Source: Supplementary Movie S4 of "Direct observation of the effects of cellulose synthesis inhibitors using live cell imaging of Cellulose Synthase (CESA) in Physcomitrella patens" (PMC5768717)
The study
The authors tag cellulose synthase proteins in the moss Physcomitrella patens, film them at the surface of tip-growing protonemal filament cells, and test two cellulose synthesis inhibitors, DCB and isoxaben.

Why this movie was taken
It is the representative DCB time-lapse for the CESA5 line (40 µM DCB), to be compared with a solvent control and an isoxaben movie. The cell is from a ppcesa5 knockout line expressing mEGFP-PpCESA5 from the maize Ubiquitin promoter. The single grey channel is mEGFP; the authors treat small spots as particles containing cellulose synthase, and separate them from vesicles by size, speed and brightness. Imaging is by variable angle epifluorescence microscopy, near the cell surface, started within 10 min of treatment. One panel, one frame every 2 s; the printed clock (min:s) runs from 00:00 to 05:00. The matching figure has a 5 µm scale bar; the length of the bar in the movie is not stated separately.

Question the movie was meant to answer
How do the mEGFP-PpCESA5 particles at the cell surface behave over time in the presence of DCB, in their movement and their number?

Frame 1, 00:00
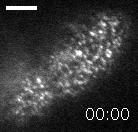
The moss protonemal cell builds its wall from the plasma membrane, where CESA proteins work in multi-subunit complexes that spin glucose from cytosolic UDP-glucose into glucan chains that bundle into microfibrils. In land plants generally, these complexes are assembled in the Golgi, delivered by vesicles and recovered by endocytosis. Polymerization is thought to push each active complex through the membrane, so steady particle movement serves as a proxy for synthesis, while surface number reflects the balance of delivery and removal. Here mEGFP-PpCESA5 replaces the missing native CESA5, and DCB tests both readouts. In seed plants DCB tends to slow complexes or make them accumulate at the membrane, whereas isoxaben clears them; whether moss behaves alike is the question.

At the start, the cell surface is densely populated with CESA5 particles, many so close that they merge. Their brightness varies widely: the faint small spots are candidate membrane complexes, and the few large bright bodies are probably clusters, vesicles or Golgi just beneath the membrane. The sparser stretch between the two particle-rich areas may be membrane curving out of focus. DCB is already present, so this is not an untreated baseline, and a single frame cannot show whether particles move.

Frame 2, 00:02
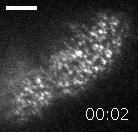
The cell surface shows two behaviours within 2 s. Most recognizable CESA5 particles hold their positions, including the largest bright body, the close pair near the cell edge and the spots in the sparser-lit stretch of the filament. That is expected whether or not DCB has acted: membrane complexes in plants typically travel a few hundred nanometres per minute, so about 10 nm in this interval, too little to see. Stillness here is therefore not evidence of inhibition.

Against this fixed background, a few spots change too fast for synthesis-driven motion. A bright spot appears beside an existing one between the large body and the close pair, another brightens sharply near the cell's flank, and a nearby spot dims. These are probably CESA5-carrying vesicles or Golgi moving through the cortical cytoplasm into and out of focus, although brightness fluctuation of overlapping particles could contribute. A single step cannot distinguish arrival from delivery into the membrane, and overall particle density has not clearly changed.

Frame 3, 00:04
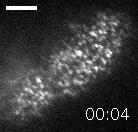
The CESA5 population is still essentially in place: the large bright body, the pair near the cell edge, the bright spot on the flank and the lead spot of the sparser-lit region all persist where they were. This is what slow membrane complexes would do over 4 s with or without DCB, so it says nothing yet about synthesis.

The two signals that rose at 00:02 have both lasted into a second frame, so they are unlikely to be noise. Of the two neighbouring spots between the large body and the edge pair, the newcomer stays bright while its older partner softens. A CESA5 vesicle or Golgi body halted just under the membrane would look like this, and so would a fresh insertion; the partner's dimming is small enough to be fluctuating overlap or focus. I see no net gain or loss of particles, and so no sign of mass clearance or accumulation.

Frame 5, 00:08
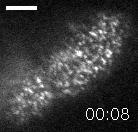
The standing CESA5 population remains in place, while turnover continues at a few individual sites. The large body, the edge pair and the lead spot of the sparser-lit region have held their positions for 8 s, still too short to reveal synthesis-driven travel or a DCB block.

Between the large body and the edge pair, the spot that arrived at 00:02 dims by 00:06 and is essentially lost by 00:08, while its older neighbour remains visible in place. A stay of about 4-6 s without a traceable path fits a CESA5 vesicle or Golgi body that visited the focal layer and left; endocytosis is possible but less likely so soon after arrival.

The flank spot argues for caution: it dims at 00:06 and is bright again in the same place at 00:08. That weakens my earlier reading of its brightening as a vesicle arriving; a resident particle fluctuating in brightness or focus fits as well. Spots are somewhat elongated across the filament in every frame so far, so this elongation is not a sign of travel. Overall density shows no clear change.

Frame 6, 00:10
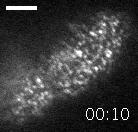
The CESA5 population stays in place for another 2 s, with no clear net gain or loss of particles. The large body, the edge pair and the lead spot of the sparser-lit region all persist, and the flank spot is still bright. Ten seconds would carry an active complex only some tens of nanometres at typical plant speeds, so neither continued synthesis nor a DCB block can be inferred.

Small brightness changes continue: one spot toward the particle-rich end sharpens, while an elongated signal beside the edge pair dims. Overall sharpness hardly changes between 00:08 and 00:10, so a focus or sample shift need not be invoked for the whole cell. These single-step changes could reflect CESA5 vesicles or Golgi moving beneath the membrane, but resident particles flickering would look the same. I would not count them as delivery or endocytosis.

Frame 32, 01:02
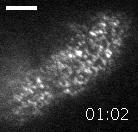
The CESA5 landmarks have stayed put for about a minute, long enough for the lack of movement to begin to mean something. The large body, the edge pair, the lead spot of the sparser-lit region and the two bright spots near the particle-rich end show no displacement beyond about 0.1 µm, and many smaller spots also match the start. At typical plant speeds an active complex would cover roughly 200 nm in the 52 s since 00:10, just above what this image can reveal, so slowing by DCB is possible but unproven. Bright bodies may also be clusters or organelles rather than synthesizing complexes.

Other CESA5 bodies come and stop. One appears toward the cell's midline from the large body at 00:12, is joined by a brighter neighbour about 0.4 µm away at 00:24-00:28, and disappears by about 00:52. Another appears beside the large body at 00:58 and persists through 01:02. Sudden arrival and a nearly fixed stay suggest CESA5 vesicles or Golgi bodies held beneath the membrane, though insertion is possible. The flank spot lost its bright state by 00:12 and faded toward background, so it too was probably a visitor. The surface remains densely populated, with no mass clearance or obvious accumulation.

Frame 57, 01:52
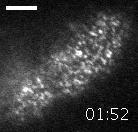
The CESA5 particles now look stationary on a timescale where active complexes should have moved. The large body, the edge pair, the lead spot of the sparser-lit region and the two bright spots near the particle-rich end remain where they were, 112 s into the movie, and so do several smaller spots, including those along the flank below the large body. At typical plant speeds a synthesizing complex would have covered about 400-500 nm, which should be visible if the bar is 5 µm. This fits stalling by DCB; the bright bodies may be organelles or clusters that never moved by synthesis, but that is less easily said of the small spots.

Trafficking evidently continues. The bright spot beside the large body vanishes between 01:08 and 01:10, after about 12 s at one fixed place, which supports a visiting vesicle or Golgi body over a lasting insertion. From about 01:06 a faint spot appears between the large body and the flank and stays, a possible insertion. A spot beyond the lead spot brightens and peaks at 01:50-01:52, probably CESA5 compartments gathering beneath the membrane. Gains and losses are local, and I see no mass clearance or general accumulation.

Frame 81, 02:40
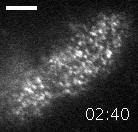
The cell keeps much of its CESA5 population anchored, bright bodies and small spots alike. The large body, the edge pair, the lead spot, the two spots near the particle-rich end and the smaller spots along the flank below the large body have stayed put for 160 s, when synthesis at typical plant speeds would have carried a complex about 600-700 nm. The small spots shifted by only about 0.1 µm or less. This strengthens the case for stalling by DCB, though the control is needed.

Local turnover continues, and one arrival lasts. Toward the cell's midline from the large body, a CESA5 spot flashes at 02:04, reappears at about 02:12 and remains through 02:40, close to where an earlier body parked. It could be a complex inserted at a delivery site or a compartment tethered there. A spot between the lead spot and the signal beyond it brightens over the same period and also stays. The signal beyond gives way at about 02:20 to a dimmer, elongated cluster, probably CESA5 compartments dispersing beneath the membrane. On the opposite flank a spot switches on at 02:30 and holds still to 02:40, a possible visitor or insertion. Density shows no clear clearance or accumulation.

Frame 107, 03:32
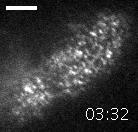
The cell's CESA5 particles remain anchored, and the smaller ones carry much of the evidence. Several spots along the flank below the large body and the brighter landmarks are still in place after 212 s. At typical plant speeds active complexes would have travelled about 800-900 nm, well above what this image can resolve if the bar is 5 µm. The large body has dimmed gradually without moving, so it may be sinking in depth or losing CESA5. The stillness fits DCB stalling, though organelles or clusters could also sit still, and only the control gives moss's normal speed.

The cluster beyond the lead spot is bright and compact again by about 03:16, so my dispersal reading at 02:40 was premature; CESA5 compartments probably gather there repeatedly, or a resident body changes depth. The opposite-flank spot is lost just after 02:40, so it lasted only about 12 s, which favours a transient visit over stable insertion. The midline spot persists, and the spot between the large body and the flank brightens stepwise from about 03:06. Another flank spot flares at 03:30-03:32. The number of resolvable particles has not changed, and I see no mass clearance or accumulation.

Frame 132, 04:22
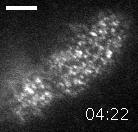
The cell's anchored CESA5 particles now make a stronger case for stalled movement. The smaller flank spots below the large body and the brighter landmarks remain in place after 262 s. At typical plant speeds, active complexes would have travelled about 1 µm, which should be visible if the bar is 5 µm. This fits DCB stalling synthesis, though only the control shows whether moss complexes normally move this fast, and bright bodies may be organelles.

Brightness still changes locally. The flank spot that flared at 03:30-03:32 is lost by 03:36, another brief visit. In the sparser-lit region one spot near the flank dims, while a close neighbour brightens abruptly at 04:10 and stays visible through 04:22. Another signal is stronger near the particle-rich end from about 03:44, and a spot near the edge pair comes and goes from about 03:56. CESA5 compartments probably move and stop beneath the membrane, but changes in focus could contribute. The midline spot that arrived at about 02:12 is still in place. The number of resolvable particles stays about the same; I see neither mass clearance nor clear accumulation.

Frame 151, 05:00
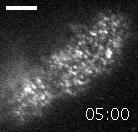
The cell ends the movie with its trackable CESA5 particles still anchored, the pattern expected if DCB stalls the complexes in the membrane. The large body, the lead spot and the smaller flank spots have all held for 300 s, when typical plant speeds would give about 1 µm or more. About half of the particles resolved at the start can be followed without a break to the end. Relative to a slight shared drift of the cell, their median net shift is only about 80 nm if the bar is 5 µm, under 20 nm/min, and dim particles move no more than bright ones. Very slow residual synthesis thus remains possible, and so does confusion with particles replaced at the same site.

Other CESA5 signals still change locally: in the sparser-lit region, the spot near the flank that brightened at 04:10 is lost at 04:44, while the bright cluster beyond the lead spot becomes more compact. CESA5 compartments probably still visit the cortex, though flicker and focus contribute. The surface stays densely populated, so I see no clear clearance or accumulation within 5 min; attributing the stillness to DCB needs the solvent control.

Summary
In the moss filament cell, CESA complexes in the plasma membrane spin glucan chains into the wall. Polymerization is thought to push them along, while vesicle delivery and endocytosis set their surface number. With DCB already present at 00:00, CESA5 particles densely populate the surface. Up to about 00:10 their stillness means little, because synthesis would move a complex only tens of nanometres. By 01:52 bright landmarks and small flank spots alike had held long enough to suggest stalling, and both hold to 05:00.

Around this anchored population, CESA5 bodies come and go. One parks toward the midline from 00:12 to about 00:50, one beside the large body from 00:58 to 01:08, and one on the opposite flank from 02:30 to 02:40. A few arrivals last, notably a midline spot from about 02:12. The signal beyond the lead spot brightens by 01:52, weakens by 02:40 and is bright again by about 03:16. The surface stays densely populated, so the cell neither cleared nor obviously accumulated CESA5.

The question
For movement, CESA5 particles are almost immobile under DCB. About half of those resolved at the start can be followed to the end, and long-lived tracks drift at a median of about 20 nm/min, close to the measurement limit. In the paper's solvent-control movie of the same protein (Supplementary Movie S3), the same tracking gives about 140 nm/min with displacement growing steadily in time. Across 290 s the surface pattern stays 0.85 correlated with itself under DCB, against 0.40 in the control and 0.33 under isoxaben (Supplementary Movie S5). This supports a DCB effect on movement, from one cell per condition. Speeds assume a 5 µm bar, consistent with the labelled bar of Supplementary Movie S1. In seed plants one report has DCB stopping CESA completely, while another found speed cut by about 35-50% (PMC5678151); this moss cell looks closer to a stop.

For number, resolvable particles stay nearly constant (about 90 at the start, 84 at the end), and the control is similarly flat. DCB is linked to hyperaccumulation in seed plants (PMC3557698), but any change before filming, or slower than 5 min, would be missed.

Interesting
1. CESA5 visitors arrive within one 2 s frame, hold almost still for about 10-40 s and vanish as abruptly. Such jumps are about as frequent as in the control, so DCB seems to stall complexes without stopping trafficking. Moderately sure; focus changes and flicker mimic some events. In Arabidopsis, small CESA compartments associate with cortical microtubules (PMC10656550), so the visitors may be tethered there. Test with microtubule and Golgi markers at two focal depths.

2. Two spots toward the midline from the large body, arriving at about 01:06 and 02:12, stay to 05:00. They could be new insertions that stall on arrival, or parked organelles. Low confidence. Bleaching a patch of membrane and tracking returning particles, with and without DCB, would separate delivery from movement.

3. The signal beyond the lead spot starts as a dimmer, elongated group and ends bright and compact, so CESA5 may repeatedly collect at one cortical site. Low to moderate confidence; a resident body changing depth fits too. Imaging with endocytic, Golgi and microtubule markers, beside the solvent control, would show what anchors it and whether DCB matters.

